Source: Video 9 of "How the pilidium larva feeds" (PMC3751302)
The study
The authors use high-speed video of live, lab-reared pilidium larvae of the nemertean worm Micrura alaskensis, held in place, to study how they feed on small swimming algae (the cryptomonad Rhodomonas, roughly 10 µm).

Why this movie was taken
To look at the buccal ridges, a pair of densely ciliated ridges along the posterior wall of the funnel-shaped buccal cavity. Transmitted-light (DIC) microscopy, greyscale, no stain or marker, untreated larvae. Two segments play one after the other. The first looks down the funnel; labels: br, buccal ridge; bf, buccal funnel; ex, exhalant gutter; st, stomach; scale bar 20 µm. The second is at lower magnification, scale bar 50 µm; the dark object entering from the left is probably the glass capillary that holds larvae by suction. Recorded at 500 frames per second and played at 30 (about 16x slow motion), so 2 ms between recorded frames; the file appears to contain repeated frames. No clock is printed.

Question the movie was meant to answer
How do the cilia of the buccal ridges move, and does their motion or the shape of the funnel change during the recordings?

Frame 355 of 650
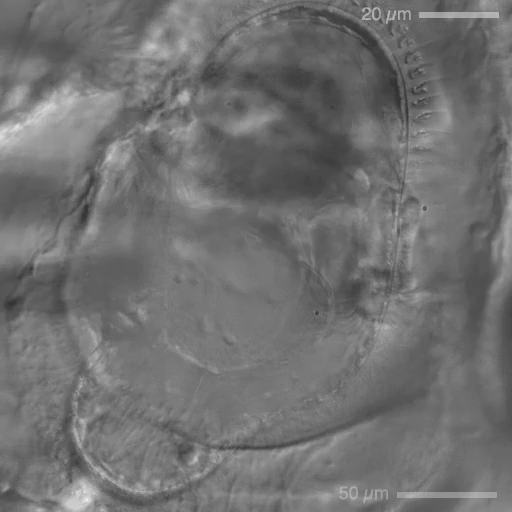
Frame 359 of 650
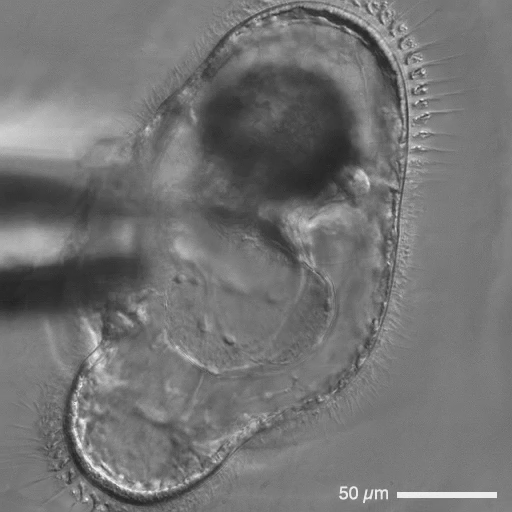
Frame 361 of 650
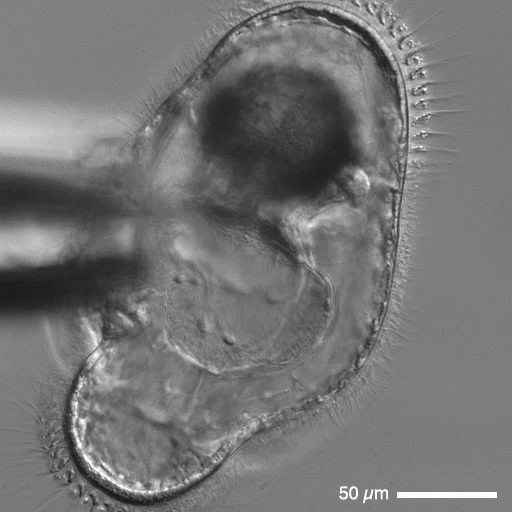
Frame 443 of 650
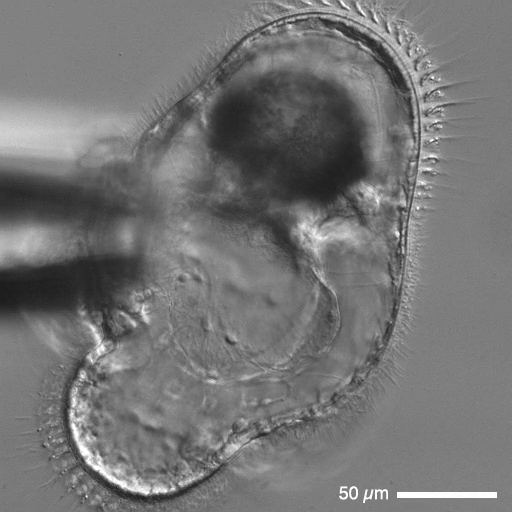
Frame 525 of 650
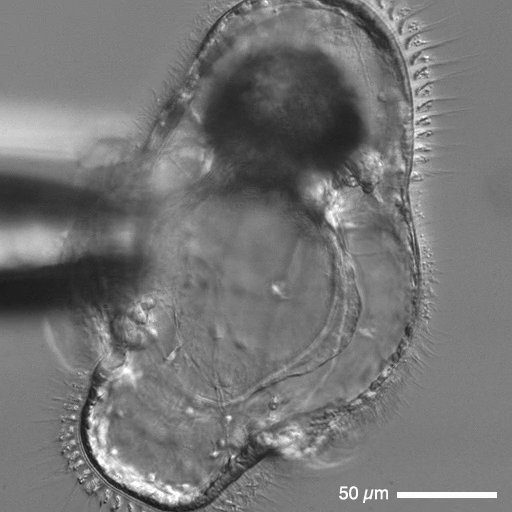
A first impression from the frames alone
A two-phase postural movement (brief shortening and kinking, then a reverse swing and wide opening of the funnel) starts before any alga is visible in the funnel. Seen: posture is steady to about 426. By 443 the stomach end has swung and the wall beside the throat has kinked. Between 463 and 519 the larva swings back past its starting pose, the funnel opens, and the margin puckers and stays puckered to the end. A particle is first clear in the lumen at about 519. Inference: this looks like a patterned muscular act, a short preparatory contraction followed by sustained opening, rather than a twitch. It could be a gulp-like capture response to an alga sensed while still out of focus, for example at the band or under the bell, or a spontaneous or suction-provoked movement. The background describes this movie as being about buccal ridge cilia, so the movement is extra information on how muscle and cilia share feeding.

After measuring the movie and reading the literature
Tethered larva swings, then opens its feeding funnel
In one filmed capture, a tethered ribbon-worm larva makes a quick small swing and then a larger, lasting opening of its feeding funnel before the alga comes into view inside; the authors themselves label this clip a capture event, so only the small first swing and the timings are unreported.

What could not be tested comes first. No prey-free movie was opened, the triggering cell is never seen outside the larva, and one focal plane cannot separate tilt from true shortening. This is one event.

The event itself is real. Movement starts at about frame 419-423, not after 426. For about 20 ms the body swings about 4 degrees and 5 um; from about 439 it swings back past its starting pose. I infer 2 ms per kept frame from the ridge beat and Fig 6D'. The phases differ in kind. The first is mostly rigid: 2.1 of 7.9 um survives a rigid fit, and the body shortens 1%. The second is a deformation: throat to funnel floor lengthens 26% by frame 519 and 31% by the end. Dense flow agrees closely. Widening begins near 437, so the phases overlap. Not every dimension grows: the funnel floor moves 10.6 um closer to the lower lobe.

The alga is detectable as a blur at about 485-503, some 70-80 ms after onset. That does not make the movement anticipatory. The video legend states that this segment is a capture event, the text cites it for ridges being redrawn on capture, and captures are described as starting within milliseconds of contact at the ciliated band, before the cell is inside. The opening posture is drawn in Fig 6E. In Video 10, the stomach moves 11.6 um from the funnel wall with the cell visible during the approach and without initial shortening there, although another span narrows by 9.9 um.

Is the first swing a preparatory contraction or recoil? A small swing followed by a larger opposite one appears in 5 of 8 other capillary-held captures: Video 5, Video 6 and three of six Video 4 clips; three clips do not show it clearly. I therefore favour recoil of a tethered body only modestly. I also could not show that a lappet moves first: one blurred margin starts one sample before the body and another one sample after. My frequency analysis did not reproduce the ridge speed-up the legend reports, because tissue motion confounds it. The pipette check is good only to about one pixel.

So the first reader saw a real sequence with slightly late frame numbers, and guessed 'gulp-like capture' correctly. The capture and the funnel opening are published. What is left is a small swing, its reversal and its timing in a single capture, with cause untested.

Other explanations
1. Active preparatory contraction before opening (about 0.2; compatible with capture). For: 2 um shortening in two tracking methods. Against: 1-2% in projection could be tilt; one event; in Video 10 stomach-to-lobe and stomach-to-funnel-wall lengths fall by at most 0.4 um before rising. One Video 10 span does shrink (funnel wall to right wall, -9.9 um), but alongside the opening, not before it.
2. Spontaneous or suction-provoked movement, alga coincidental (about 0.05). For: trigger unseen, no prey-free control. Against: authors' legend; larvae reported largely insensitive to holding.
3. Pure rigid rotation, drift or refocus for the whole event (under 0.03). Against: residual deformation 7-9 um and 26-31% throat-to-floor stretch. Rigid motion does dominate phase 1.
4. Response to a cell already inside the vestibule but out of focus (about 0.1). For: Video 10 opens with a cell already inside; unresolved feature at 421-429. This would still be a capture response.

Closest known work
PMC3751302 (the only paper opened; the source): same clip, identified as a capture event; capture flexures and the funnel-opening posture are described. Left as new: a measured small swing, its reversal and the delay to alga visibility in one event. It cites the phoronid actinotroch, whose hood lifts on particle contact (refs 11, 12, not opened): same logic, different organ. By abstract only: PMC3658900 (actinotroch muscle development), PMC3670813 (pilidium nervous system), PMC3014920 (pilidium development). Three searches found no other pilidium capture kinematics.

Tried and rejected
Prey-free control: none opened, cannot be run. 3D tracking to separate tilt from shortening: impossible with one plane. Lappet leading the body: tested, not shown. Ridge acceleration: the FFT did not show the published speed-up (left-ridge peak period 13.5 kept frames before, 16-28 after), but tissue motion confounds it. Stomach segmentation dropped because its area jumps. Video 10 ridge landmark probably slides along the ridge late, so the opening there is best judged by stomach to funnel wall (+11.6 um) and stomach to anterior lobe (+12.5 um) at frame 171. In Video 5, points on the inset or blank field were ignored. Video 4 was tracked every fourth frame with a rough scale, so counts use pixels.

